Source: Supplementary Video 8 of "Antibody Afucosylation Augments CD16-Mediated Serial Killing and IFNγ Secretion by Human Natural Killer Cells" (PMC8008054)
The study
The authors coat CD20-expressing B-cell lines with an anti-CD20 IgG1 antibody or its afucosylated version (anti-CD20-AF), which binds the NK cell receptor CD16 more strongly, and follow contacts between primary human NK cells and these targets by live imaging.

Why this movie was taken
It is an example from the 3D Matrigel experiments, used as a more physiological setting than microwells. Targets are 721.221 B cells coated with anti-CD20-AF, mixed at one NK cell to three targets. NK cells (Calcein Red-Orange) are shown in blue, targets (Calcein Green) in green, and dead cells (To-Pro-3) in red, over brightfield. Single panel, confocal, 20x objective. The paper states one image every 3 min for 6 h; this clip has 60 frames with a printed clock from 00:00 to 00:59, whose unit is not given and may only count frames. No scale bar visible.

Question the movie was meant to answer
How do NK cells interact with coated target cells in a 3D matrix over time, and what happens to the targets?

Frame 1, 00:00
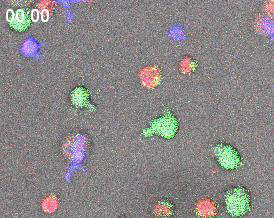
This is antibody-dependent killing in three dimensions: human NK cells must crawl through Matrigel to find 721.221 B cells coated with anti-CD20-AF. The antibody binds CD20 on the target and presents its Fc to CD16 on the NK cell. In other work, CD16 engagement triggers actin-rich synapse formation and release of perforin and granzymes, which permeabilise the target and start apoptosis. 721.221 cells lack most HLA class I, so they offer little inhibition and can also be killed without antibody. The movie asks whether NK cells find, hold, kill and leave targets in a matrix.

The encounter is already under way. At least five targets retain Calcein Green, so their membranes are intact; two extend blunt processes, showing that they are themselves motile or deforming against the gel. Several others are To-Pro-3 positive with only remnants of calcein, so their membranes have failed; whether NK cells killed them or they died during preparation cannot be known from one frame. One NK cell overlaps a dim, partly To-Pro-3-positive target while trailing a long branched process, probably a synapse with or after killing, although overlap in depth is possible. Another NK cell lies against a dead cell, while two are rounder and unattached, apparently still searching.

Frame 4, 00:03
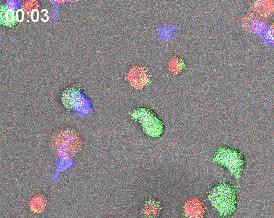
One of the apparently searching NK cells has found a living target and engaged it. It crawled toward the target head first, a thin tail stretching back toward another calcein-bright cell, touched it at 00:02, then spread along its side by 00:03. The tail is probably a uropod or a lingering tether. Contact probably lets CD16 bind the antibody's Fc and arrest migration. The target has lost its processes and become rounder. Its calcein is already about a third weaker than at 00:02, while an uncontacted neighbour keeps its dye, which may be the first leak, although the overlying NK cell could contribute. To-Pro-3 is not yet visible.

The NK cell on the dim target stays attached while shifting around it, ending mostly outside but joined by a neck. To-Pro-3 is now stronger and more widespread there, consistent with membrane failure progressing under attack, although changing overlap or focus may contribute.

The other round NK cell merely drifts with the dead cells, so "searching" was too strong for it. Uncontacted live targets keep changing shape, so deformation alone does not signal killing.

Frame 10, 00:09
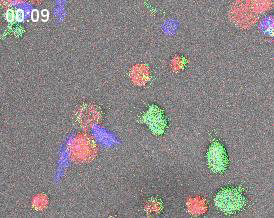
The newly engaged target dies, making this the first kill here followed from first contact to membrane failure. Its calcein, already weaker at 00:03, is mostly lost by 00:04, two clock units after first touch. To-Pro-3 appears faintly around 00:06 to 00:07 and is clear by 00:09, when the cell is round and looks wider. This order fits perforin damage letting calcein leak out quickly while To-Pro-3 enters and accumulates on DNA more slowly. CD16 probably triggered the attack, but natural killing without antibody cannot be excluded. Uncontacted targets nearby keep their calcein, and two of them touch and separate unharmed, so general dye loss is an unlikely explanation.

The killer withdraws its body early but keeps a thin attachment while its victim fails. It then slides against the neighbouring dead target and elongates away, with its front end still between the two corpses; full detachment is not yet visible. The other NK cell remains stretched along its dead target, whose To-Pro-3 has intensified, so target death has not promptly ended that contact.

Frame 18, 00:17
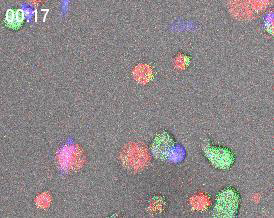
The killer NK cell has become a serial attacker, moving from its first victim to a second living target. It did not leave after the first kill: from 00:10 to 00:14 it spread over the corpse again and towed it through the matrix, so the withdrawal noted earlier was not detachment. Unattached corpses barely move, which argues against drift. Strong adhesion, probably including CD16 bound to antibody on the dead cell, would explain the drag.

The second target was changing shape nearby and, by 00:16, had shifted toward the NK cell, rounded up and overlapped it. By 00:17 its calcein has dropped sharply while other live targets stay bright, suggesting rapid membrane damage, though To-Pro-3 is not yet clear and a focus change could contribute. The NK cell is now compact on the target's far side, apparently free of the first corpse.

The other NK cell stays on its dead target, repeatedly shifting with it. Another elongates without engaging anything.

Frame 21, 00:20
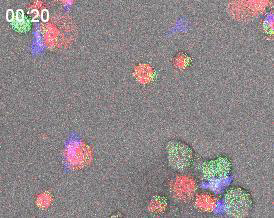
The killer NK cell takes on a third living target before its second victim is visibly To-Pro-3 positive. At 00:18 it bridges the two, then by 00:19 it has spread along the third target, which rounds up. By 00:20 that target is lobed and its calcein has begun to dim, probably early perforin damage. The second target's calcein stays low, favouring real leakage over a focus change. Moving on this early suggests the NK cell need not wait for its target's full collapse and still has lytic granules left.

The first corpse and second victim shift with the killer at 00:19, so my reading that it was free of the corpse was probably wrong; thin tethers or victims sticking together could link them.

Another NK cell has joined: NK signal appears over the edge of the nearby fourth target at 00:18 while the killer is a cell's width away on the third. That target loses most of its calcein by 00:19, so two NK cells probably strike two targets almost together. By 00:20 the newcomer lies between this target and a neighbouring corpse. Neither new victim shows clear To-Pro-3 yet. The long-attached NK cell still holds its corpse.

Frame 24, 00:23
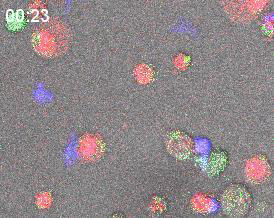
The killer NK cell keeps pressing its third target without letting go of the second. It squeezes between them at 00:21, then rounds up against both by 00:22 to 00:23, with an extension over the third, whose calcein keeps fading. The second victim now shows faint To-Pro-3 beside patchy residual calcein, about five clock units after its calcein dropped. This supports true membrane failure and suggests slower dye entry than in the first kill. The fourth target is dim with at most a trace of To-Pro-3, and NK signal remains between it and the neighbouring corpse.

The first corpse is overlapped by the killer at 00:21 and apparently shifted aside. A dead cell isolated beyond the third target at 00:23 may be that corpse, now released, or another cell entering focus.

Another NK cell gives this movie's clearest detachment: it slides along a large dead target, hangs by a neck at 00:22 and crawls free by 00:23, leaving a nearby calcein-bright target unharmed. The long-attached NK cell still grips its corpse, but now only at the edge.

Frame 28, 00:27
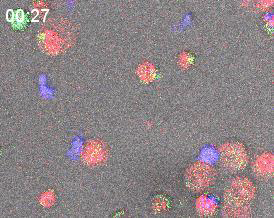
The killer NK cell's second and third victims, together with the neighbouring fourth target, now complete membrane failure. The second gains To-Pro-3 steadily. The fourth turns faintly positive around 00:24 to 00:25. The third, lobed until 00:24, becomes round and faintly positive by 00:25, then widens by roughly a third and stains clearly by 00:27. Swelling around membrane failure probably reflects water entering through a leaky membrane. Dye follows the start of calcein loss by about four to five clock units in all three, against about three in the first kill, so the four kills differ little. The uncontacted bright target keeps its calcein.

The killer withdraws its extension from the third target and rounds up, yet still touches both victims. The second has swung around it, again suggesting persistent adhesion or tethers. The long-attached NK cell's corpse likewise swings to its other side at 00:24 and back, while the NK cell hardly moves.

Another dying body appears beside the fourth target at 00:27; its origin is unclear. Unattached NK cells change shape without engaging anything.

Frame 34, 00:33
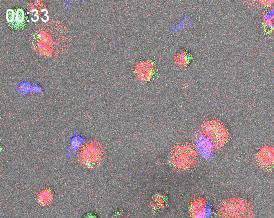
The killer NK cell has stopped killing but not let go: it sits between its second and third victims, and no new living target is engaged. Both corpses gain To-Pro-3 steadily, as expected while dye keeps reaching DNA through failed membranes. They swing back and forth around the NK cell, which itself moves little, while the isolated corpse nearby barely shifts. Persistent adhesion, probably including CD16 bound to antibody still on the dead cells, could hold the trio together and limit further serial killing. In a similar Matrigel assay with rituximab-coated Daudi cells, blocking CD16 shedding reduced detachment and left NK cells engaging fewer targets (PMC6122987).

By 00:33 To-Pro-3 signal overlaps the killer too. It has probably slipped over or under a corpse, but early NK cell death cannot be excluded.

The fourth target and the dying body beside it appear as one broad, diffuse mass from 00:28, through swelling, merging or overlap. The NK cell there stays on the neighbouring corpse. The long-attached NK cell contracts by 00:33, still touching its victim. The NK cell that left its corpse at 00:23 rounds and stretches repeatedly but shifts by less than its own length, so it deforms without yet making headway.

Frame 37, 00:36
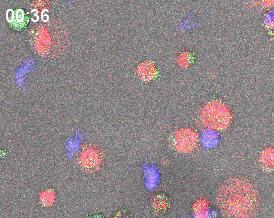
The killer NK cell is still bound to its second and third victims, and its own membrane now looks intact. It rounds up at 00:34, and by 00:36 it keeps a compact Calcein Red-Orange body while the overlapping To-Pro-3 signal clears, so NK cell death at 00:33 now looks unlikely and overlap in depth fits better. Both corpses pivot around it as the trio moves together, while the isolated corpse hardly shifts, which again suggests persistent adhesion. No new target loses calcein.

Another NK cell appears abruptly at 00:35, probably from another depth, then turns and crawls past a small dying cell toward the trio without stopping. The free NK cell also reorients, trailing a tail before stretching back toward the same dead target it left at 00:22 to 00:23. Detachment therefore need not be final: the corpse probably remains attractive or sticky, though a chance encounter in the gel is possible. It does not engage the intact target beyond.

The long-attached NK cell re-elongates beside its corpse, so its contraction was not the start of release. The diffuse dead mass disappears and returns broader at 00:36, so movement through the focal plane may explain its apparent swelling.

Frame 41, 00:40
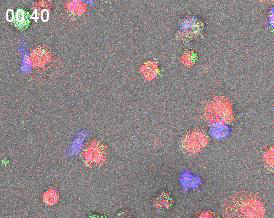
A second NK cell now makes what looks like a fresh kill, so cytotoxicity in the matrix has not ended with the serial killer. A calcein-bright target appears beside a dim, previously unattached NK cell at 00:37, from outside the field or another depth. They touch through 00:38, the target rounds under the NK cell at 00:39, and by 00:40 its calcein has collapsed, while the other bright target keeps its dye. This probably reflects perforin damage; To-Pro-3 is not yet clear, and a focus shift could contribute.

The NK cell returning to its former corpse takes hold of it again. The dead cell lay almost still while unattached, but shifts by more than half a cell width when the NK cell rounds against it at 00:37 and keeps moving with it. The NK cell overlaps it at 00:39, then stretches along its side by 00:40 toward the intact target nearby. Antibody still on the corpse could support this pull. Another NK cell reaches a thin process to the trio at 00:38, then retracts it and moves past.

The serial killer stays with both victims. To-Pro-3 overlaps it at 00:38 to 00:39 and clears again, further favouring overlap in depth over NK cell death.

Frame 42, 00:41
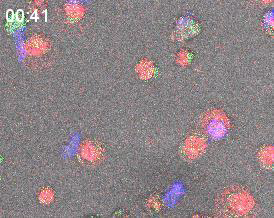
The NK cell stretched along a corpse near the intact target now reaches that living cell as well. Its leading end touches the target's edge while its body stays on the corpse, which shifts toward the target with it. The target has broadened and its calcein looks somewhat weaker, but it shows no clear To-Pro-3. This may be the start of an attack, or only a shape or focus change behind the clock. A bridge like this preceded the serial killer's third attack, so holding a corpse need not prevent a new contact.

The serial killer's upper victim swings over it, restoring the To-Pro-3 overlap, while a short NK spur points toward the other corpse, possibly a tether. The roaming NK cell elongates and meets the small dying cell. The target whose calcein collapsed at 00:40 remains dim under its NK cell, favouring real leakage, but its To-Pro-3 is still not clear.

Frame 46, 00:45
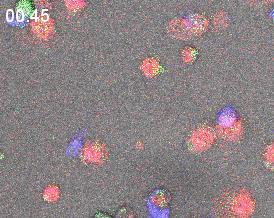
The NK cell that was bridging a corpse and a living target commits to the living one. It draws its body off the corpse and becomes compact against the target from 00:42 to 00:43. The corpse nevertheless follows: when target and NK cell move toward the field edge at 00:45, it shifts by more than half a cell width after them while other corpses stay put. A thin tether or dead and living targets sticking together probably links them, so a new engagement need not mean full release. By 00:45 the target is rounder but still calcein-bright without clear To-Pro-3, so the weaker calcein at 00:41 was not lasting leakage. Contact is established; killing is not.

The fresh kill from 00:40 probably reaches membrane failure. To-Pro-3 builds from 00:43 to 00:45 in two bodies flanking the NK signal, three to five clock units after calcein loss as in earlier kills, although one may be a neighbour entering focus.

The serial killer passes across its victim and emerges on the outer side. To-Pro-3 covers its round body while it overlaps the corpse, but by 00:45 only the half still touching the victim is positive and the protruding half is clear. This favours overlap in depth over NK cell death.

The roaming NK cell wraps around the small dying cell and circles it, probably held by adhesion. The long-attached NK cell keeps its corpse.

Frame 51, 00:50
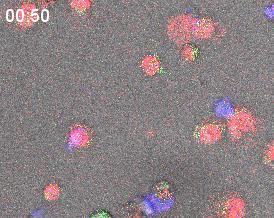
The serial killer NK cell is very probably alive. From 00:46 its body separates from the To-Pro-3 signal, keeps its Calcein Red-Orange and changes outline while still holding one victim. The other corpse sits slightly apart, possibly released or linked by an unseen tether. It attacks no new target.

The 00:40 kill now shows clear membrane failure: both bodies flanking that NK cell gain To-Pro-3, though which is the original target remains uncertain.

The living target beside the recently committed NK cell stays calcein-bright through 00:48 as both near the field edge. Both vanish at 00:49, more likely by leaving the field or focal plane than by killing. At that moment the corpse this NK cell had handled shifts abruptly into their former position, which fits its still being towed.

A second NK cell appears at 00:47 and seems to join the roaming one beneath the small dying cell. The long-attached NK cell contracts over its corpse by 00:50, still without release.

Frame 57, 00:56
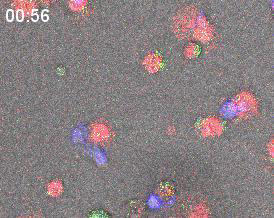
The NK cells keep holding dead targets and make no visible new kill, so contact now far outlasts cytotoxicity. The long-attached NK cell slides from over its corpse to the side from 00:53, and by 00:56 the two touch only at the edge. This is its nearest approach to release, but earlier retreats to the edge reversed, so detachment is not established.

A free NK cell comes in from the field edge, passes close to a calcein-bright target at 00:52 to 00:53, rounds briefly and then crawls to the long-attached pair by 00:56. That target keeps its calcein, so proximity alone does not lead to rapid killing; the cell may not have formed a productive synapse, or may have passed at another depth.

The serial killer rounds up while its victim pivots around it, then overlaps the corpse at 00:55 to 00:56, probably through persistent adhesion. The two NK cells beneath the small dying cell bunch together, then one sends a thin process around it. A dead body now lies beside them from 00:55. It may be the large corpse that lay well apart at 00:50 and was drawn along the field edge, or another body entering view.

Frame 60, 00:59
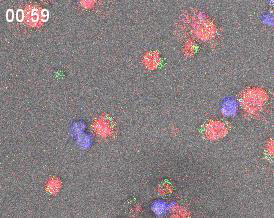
The NK cells end the movie loosening from dead targets without clearly leaving them. The serial killer slides off the corpse it overlapped at 00:56 and is round between its second and third victims by 00:59, with at most edge contact. Its body keeps Calcein Red-Orange and is clear of To-Pro-3, so it has probably survived its kills with its membrane intact. Rounding could reflect weakening of the synapse, but thin tethers or a return to the corpse remain possible.

The long-attached NK cell barely touches its corpse, while the free NK cell that reached it contacts the corpse at 00:57, then rounds up against its fellow NK cell. Beneath the small dying cell, NK signal becomes compact and separates from that cell, then by 00:59 meets a dead body at the field edge, probably the one that lay beside it from 00:55.

No new kill is visible. A calcein-bright target near the field edge persists through 00:58, then disappears, more likely leaving view than dying. Few intact targets remain in view, so lack of prey, as well as lingering contact or exhausted killing capacity, could explain the late pause.

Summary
NK cells migrate through the matrix, adhere to antibody-coated B cells and damage their membranes. In other work, CD16 binding to antibody triggers perforin and granzyme release. Here, targets round up, lose Calcein Green one to three clock units after first visible contact, and later gain To-Pro-3. One NK cell touches a living target at 00:02, and that target stains by 00:06 to 00:09. The NK cell tows the corpse (00:10 to 00:14), then attacks a second target (calcein drop at 00:17) and a third (00:19 to 00:20). A different NK cell probably kills a fourth target, whose calcein falls by 00:19. Targets two to four become To-Pro-3 positive between 00:22 and 00:27. The serial killer then holds two corpses, which pivot around it, and takes no new target in view. Another NK cell probably kills at 00:40, with staining growing from 00:43 to 00:50. By 00:59 contacts are loosening, but release is unproven. The serial killer retains Calcein Red-Orange and is clear of To-Pro-3, so it has probably survived.

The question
The movie answers partly. NK cells find, spread on and hold coated targets in 3D, and contacted targets often lose membrane integrity. One NK cell can attack three targets in sequence (00:03 to 00:27; compare 00:00, 00:20 and 00:33), and contact commonly outlasts death (00:33 to 00:59). The authors' caption reports four targets lysed sequentially; four die here by 00:27, but the fourth appears to be struck by a second NK cell. Contact is not always followed by visible killing: one engaged target stays calcein-bright through 00:48, then leaves view. The long-held corpse was already failing at 00:00, so its full contact time is unknown. Without uncoated or normally fucosylated controls, the movie cannot show what the antibody or afucosylation contributes. The clock advances one unit per frame, so one unit is probably 3 min. Cells changing depth still limit counts and timing.

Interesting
First, calcein loss began about three to five clock units before To-Pro-3 was clear in all four early kills. The third target swelled most as it stained. This could mean graded membrane damage, partial repair or slow dye entry. The order is fairly certain, its cause is not. Perforin inhibition, calcium imaging and caspase reporters would help.

Second, corpses were towed and swung around NK cells while isolated corpses barely moved. A second NK cell left a corpse at 00:23, returned to it at 00:37, and the corpse then moved with it even as it engaged a living target (00:42 to 00:49). Persistent adhesion is likely; CD16 involvement is a guess, though blocking CD16 shedding reduced NK cell detachment in a similar Matrigel assay (PMC6122987). Volumetric membrane imaging could reveal tethers, and CD16 blockade, CD16-shedding inhibition or LFA-1 blockade after killing could identify what holds them.

Third, the serial killer engaged its third target before the second stained, then stopped. It may not need full target collapse to move on; I am moderately sure. Lack of prey, corpse retention, lower CD16 responsiveness or granule depletion could explain the stop; in other work repeated CD16 activation lowers perforin secretion (PMC6122987) and serial killing reduces perforin and granzyme B (PMC1828617). Adding fresh targets while imaging CD16 and labelled granules would separate these.

